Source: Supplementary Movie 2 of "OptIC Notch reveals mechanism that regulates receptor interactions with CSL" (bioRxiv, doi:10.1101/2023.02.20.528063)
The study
The authors build light-controlled versions of the Notch receptor in Drosophila, in which the Notch intracellular domain (NICD) is tethered to membrane, and use them to study how NICD and its DNA-binding partner CSL meet. Blue light is meant to reassemble a split TEV protease and expose its cutting site next to NICD.

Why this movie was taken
It tests the modified construct OptIC-Notch{ω}, which carries a second light-sensitive LOV domain placed to cover a CSL-binding motif of NICD in the dark. The tissue is a live, dissected third-instar larval salivary gland expressing the construct. The single greyscale panel shows the mCherry tag fused to NICD, so brightness reports where tagged NICD is, whether tethered or free. The gland is exposed to 458 nm light for 20 minutes while mCherry is imaged. By the methods, movies are a single confocal plane, one image every 2.58 s. The printed clock (min:s) runs from 00:00 to 20:00. Scale bar 20 µm.

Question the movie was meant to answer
Does the distribution of mCherry-tagged NICD within the cells change during blue light exposure, and if so, where and how fast?

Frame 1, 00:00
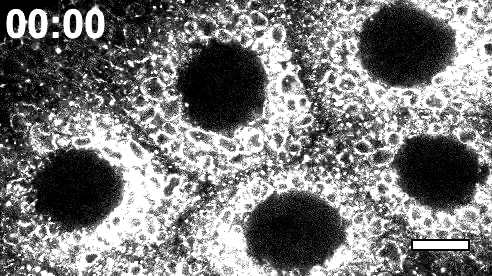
These are salivary gland cells of a Drosophila larva, giant secretory cells whose polytene nuclei, roughly 30 µm across here, make it easy to see whether a protein is inside or outside the nucleus. In normal Notch signalling, ligand-triggered cleavage frees NICD from the membrane, and NICD enters the nucleus, where it joins CSL and the co-activator Mastermind on target genes. OptIC-Notch{ω} replaces the ligand with light: blue light should reassemble the split TEV protease and expose its site so that NICD is cut free, while the second LOV domain should uncover the CSL-binding motif. The experiment asks whether tagged NICD then leaves its tether and builds up in nuclei.

At the start, NICD is held in the cytoplasm. All five nuclei are nearly empty of mCherry, so little free NICD has leaked in; the lowest is slightly less dark than the others and the upper-right one is next, so a trace of free NICD or out-of-focus haze is there before light can act. The tag instead outlines many rings several micrometres wide, crowded around the nuclei, plus small puncta, as expected for a protein anchored in the membranes of internal compartments. The rings are probably secretory (glue) granules or large endolysosomal vesicles; mCherry alone cannot tell which, although mature glue granules measure 3–3.5 µm (PMC10099382) and the largest rings here are wider. Borders between cells are not strongly outlined, so in this plane most of the construct sits on internal membranes. The cytoplasmic signal is near saturation, so modest losses there could go unseen, and nuclear gain will be the clearer readout.

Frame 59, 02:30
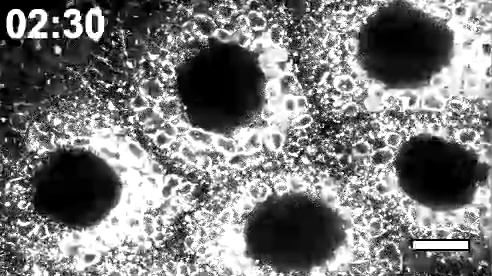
NICD is still overwhelmingly outside the nuclei after two and a half minutes of blue light. All five nuclei remain dark against the packed cytoplasm. The lowest nucleus is a shade greyer than the rest, but it already was at 00:00, so this is mostly a starting difference between cells, not evidence of newly freed NICD. Video compression smooths the nuclear interiors and swallows the faintest signal, so a very small gain could be hidden.

Such a delay is plausible. Blue light forms the LOV photoproduct in far less than a second (PMC3867380), so uncovering the sites is unlikely to be limiting. The split protease must then reassemble and cut, and enough NICD must be imported to register in a very large nuclear volume. This movie cannot yet say which step is slow, or whether cutting has begun.

The tagged compartments around the nuclei keep their ring outlines and largely their positions, so most NICD is probably still tethered to their membranes. Small puncta between them shift, consistent with ongoing vesicle movement, but show no net flow toward the nuclei.

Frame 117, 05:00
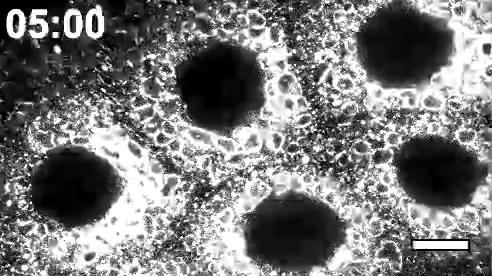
NICD has at most begun to enter the nuclei after five minutes of light. All five still look dark, but the lowest and upper-right ones are now slightly greyer than they were at the start, so a little free NICD is probably arriving in these two cells. The left, upper-middle and right nuclei remain at or close to their starting darkness.

The membrane-bound pool looks unchanged. Ringed compartments still crowd around each nucleus, and the brightest cytoplasm, beside the left nucleus, shows no visible loss, although saturation could hide a modest one. The small puncta between cells keep shifting without a net direction, so vesicle traffic continues and the gland shows no sign of damage from the light.

Part of this lag may only be the limit of detection, because compression hides the faintest nuclear signal. If the lag is real, NICD is being freed slowly, or is leaving the nuclei about as fast as it enters. Little NICD being retained by CSL on chromatin would look the same here.

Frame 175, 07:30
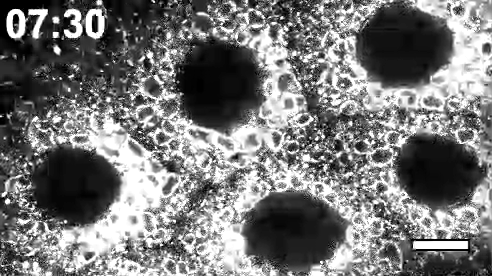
Free NICD is now probably building up in the nuclei of all five cells. Between 05:00 and 07:30 every nucleus becomes greyer than at the start: the left, right and upper-right ones gain at least as much as the lowest, and the upper-middle one, still the darkest, rises last, at about 06:30. The brightness steps are sharpened by periodic refreshes of the video compression, so exact times for single nuclei are unreliable, but a gain in five separate cells is hard to explain as flicker. Stray light from bright cytoplasm above or below the plane could add some of this haze, although the cytoplasm around the nuclei is not brightening.

The nuclear signal is largely diffuse, with no visible bands or bright spots, so this movie gives no sign of NICD gathering at particular chromosomal sites. In the lowest nucleus an elongated patch that was already the darkest part at the start gains less than its surroundings, as expected of a nucleolus that excludes NICD. Most NICD is still outside: the ringed compartments around every nucleus persist, some shifting or changing outline. Slow release from the membrane pool, with import following, would fit this, but the movie does not show cutting directly.

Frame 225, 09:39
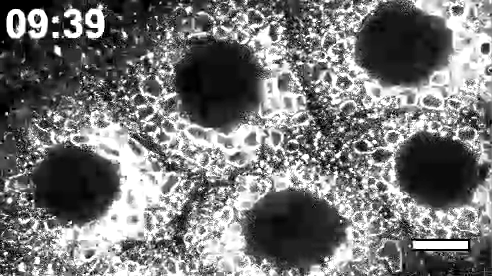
NICD keeps accumulating slowly in the nuclei. The upper-middle nucleus gains most over these two minutes, the upper-right, lowest and left ones gain a little, and the right one barely changes. The lowest nucleus stays the greyest and the upper-middle and right ones the darkest, but all five are now above their level at the start. The rise is small enough to miss by eye against such bright cytoplasm, so net entry is slow.

The cytoplasm also changes. Darker seams, probably cell margins, that were faintly visible from the start widen, most clearly between the left and lowest cells, leaving separate puncta on a darker background. Near the upper-middle nucleus, ringed compartments stand out more sharply from the haze around them. Tagged NICD may be thinning there through release, bleaching or vesicles moving away, but a small focus shift would look similar, and the gland drifts slightly in this period. The loss and the nuclear gain happen together, which fits transfer into nuclei but does not prove it. Most tag still marks the perinuclear rings, so much of the NICD is probably still tethered.

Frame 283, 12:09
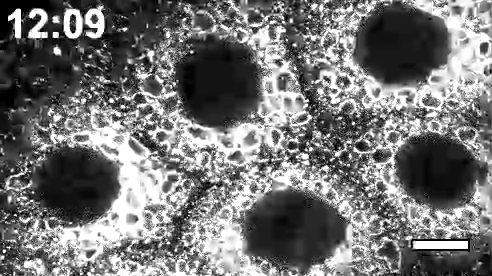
NICD continues to enter the nuclei, while most of it remains outside after twelve minutes of light. The upper-middle, lowest and left nuclei brighten most over this interval, and the upper-right and right ones by less. Compression makes each step blocky, but all five nuclei are now clearly greyer than at the start, so slow accumulation is a better explanation than flicker. The nuclear signal is still without chromosomal bands that would suggest retention on target genes.

The membrane pool changes too. Beside the left nucleus, the almost solid, saturated cytoplasm partly resolves late in the interval into separate rings with darker interiors. This hints that tagged NICD is declining in this pool, through cutting, bleaching or movement of compartments; a small focus shift could also contribute. The rings keep bright outlines, so much of the NICD is probably still tethered. The dark seams between cells persist, making them more likely to be real cell margins.

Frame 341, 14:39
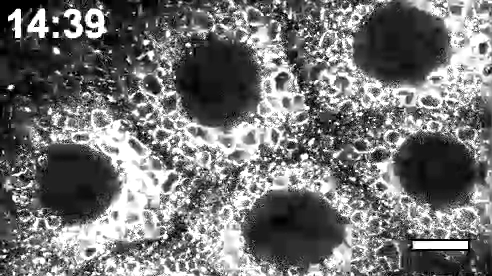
NICD is still entering the nuclei slowly, and most tag is outside after more than fourteen minutes of light. The left nucleus gains most in this interval, with its main step near 13:00, when the compressed image refreshes; its true rise is probably smoother. The right, upper-right and upper-middle nuclei also brighten, while the lowest, still among the greyest, barely changes. The signal still shows no chromosomal bands.

The left nucleus also presents a slightly smaller outline than at the start, so the focal plane may be cutting it a little differently and more haze could reach it. The other nuclei brighten with almost no change of size, so a focus shift cannot easily explain the whole gain.

The membrane pool persists. Ringed compartments beside the left nucleus continue to separate from the saturated cytoplasm, which weakly supports the earlier hint of declining tag, but their outlines stay bright, so much NICD is probably still tethered. Slow cutting, or poor retention of NICD in the nucleus, could each explain so gradual a gain.

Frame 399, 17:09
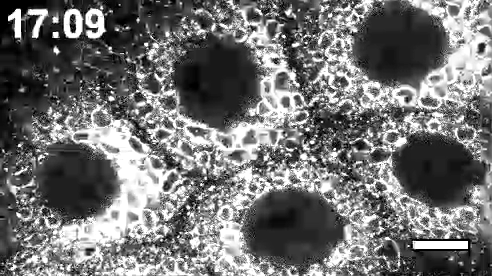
Nuclear NICD goes on rising slowly, while most NICD stays outside the nuclei after seventeen minutes of light. The right nucleus gains most in this interval, followed by the lowest and left ones; the upper-right and upper-middle nuclei gain least. Net arrival of free NICD is therefore still positive, with no sign of a plateau. The signal still shows no chromosomal bands, so there is no sign of CSL concentrating NICD on target genes. The elongated dark patch in the lowest nucleus stands out more as the rest of that nucleus fills, as a nucleolus excluding NICD would.

The membrane pool remains dominant. Beside the upper-middle nucleus and below the upper-right one, ringed compartments resolve more clearly, with darker interiors but bright outlines, so NICD still marks their membranes. Thinning haze or a small focus shift could explain this. The cytoplasm beside the left nucleus stays very bright and does not change clearly in this interval. The dark seams persist, and most compartments hold their places, as expected in cells that remain intact.

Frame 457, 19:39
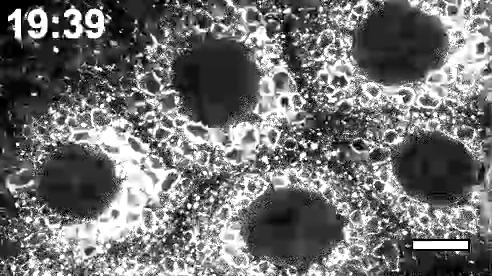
By the end of the light exposure, tagged NICD has very probably accumulated in all five nuclei, although most of it stays outside. Each nucleus brightens again in this interval by a similar amount, the lowest and left ones most. All five are now dark grey rather than nearly black as at the start, the lowest greyest and the upper-middle and right ones darkest. Out-of-focus haze is an unlikely main cause: the surrounding cytoplasm has dimmed slightly while the nuclei brightened, nuclear centres have risen, not only their rims, and the dark patch in the lowest nucleus has stayed dark, as a nucleolus that excludes NICD would.

Outside that patch the nuclear signal is diffuse, so NICD is not visibly concentrating on chromosomal sites. That does not rule out CSL binding, since a few occupied target genes could be too faint to see here.

The membrane pool persists: ringed compartments keep bright outlines around every nucleus, and those beside the upper-middle nucleus shift and change shape without clear loss. Cutting is therefore probably slow or partial, or freed NICD is exported or degraded almost as fast as it arrives. Without a dark control, this movie cannot attribute the gain to light.

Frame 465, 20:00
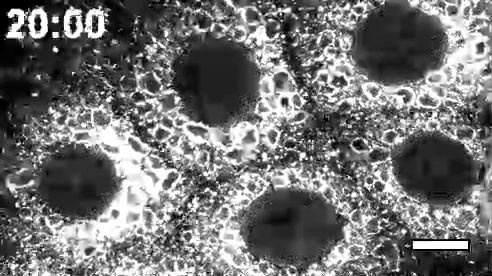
NICD did not visibly redistribute in these last 21 seconds. All five nuclei keep the same dark grey, diffuse apart from the dark patch in the lowest one, and the ringed compartments hold their bright outlines and places. Puncta and haze between cells look softer in the final frames, but this comes with a general loss of sharpness, so it is not evidence that tag was released.

After twenty minutes of light, then, most NICD is still outside the nuclei, probably still tethered to internal membranes. The nuclear gain was small but steady and similar in all five cells, with no plateau. It built up over many minutes, far more slowly than LOV domains usually respond to light, so a later step such as protease reassembly, cutting, import or nuclear retention is probably limiting. Free NICD could also be present in the crowded cytoplasm, where this tag cannot distinguish it from tethered NICD. The movie does not test whether the light-sensitive cover on the CSL-binding motif opened, because it shows neither cutting nor CSL binding.

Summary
These larval salivary gland cells hold mCherry-tagged NICD mainly in the cytoplasm, probably tethered to internal membranes. Light should reassemble the split protease, cut NICD free and expose its CSL-binding motif; free NICD can then enter the nucleus. At 00:00 all five giant nuclei are nearly empty, the lowest and upper-right slightly less so, while the tag outlines crowded, micrometre-wide ringed compartments. By 05:00 those two nuclei have gained a little; by about 06:30 all five are above their starting level. All then brighten at similar, roughly steady rates to the end, with no plateau and no chromosomal bands. At 20:00 all five are dark grey, still far dimmer than the cytoplasm. The rings keep bright outlines throughout, while the cytoplasm dims slightly and seams between cells widen. A small part of the NICD has therefore very probably entered the nuclei, while most stays outside. Slow cutting, slow import or poor nuclear retention could each explain this.

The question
Yes, the movie shows redistribution: mCherry-tagged NICD rises in the nuclei of all five cells, slowly and by a small amount. The gain is hard to detect before about 5 minutes, partly because compression hides faint signal, and then builds for the rest of the exposure; 00:00, 07:30, 12:09 and 20:00 show it best. Haze or focus is unlikely to explain most of it, because the surrounding cytoplasm dims, four of the five nuclei barely change size, nuclear centres brighten, and a dark patch in the lowest nucleus stays dark. In the study's companion movie of OptIC-Notch, without the second LOV domain, nuclei also fill, over ten minutes; the two displays may be scaled differently, so speeds cannot be compared safely. Slight cytoplasmic loss is visible, but saturation, bleaching and focus drift prevent measuring it. Without a dark control the gain cannot be attributed to light, and the movie shows neither cutting nor CSL binding.

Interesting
NICD marks the borders of large perinuclear compartments, clear at 00:00 and still present at 20:00. These may be glue granules or endolysosomes, so much of the construct may be held in, or sorted to, secretory or degradative membranes, perhaps out of the protease's reach. Mature glue granules measure 3–3.5 µm (PMC10099382) and the largest rings here are wider. The ring pattern is certain; its identity is not. Co-imaging Sgs3-GFP, Rab7 and Lamp1 would test it.

The five nuclei start at different levels but gain signal at nearly the same rate. Release may therefore be limited by something the cells share, such as protease activity or light dose, more than by how much construct each holds. This is a guess, since cytoplasmic levels are saturated. Raw intensities at several light doses, with dark controls, would test it.

The lowest nucleus contains an elongated darker patch in the same place from the start, which gains far less signal than its surroundings. It is probably a nucleolus that excludes NICD; compact dark spots also sit inside the nuclei in the companion movie. Compression blurs its shape. Uncompressed imaging with fibrillarin and a DNA marker would decide.

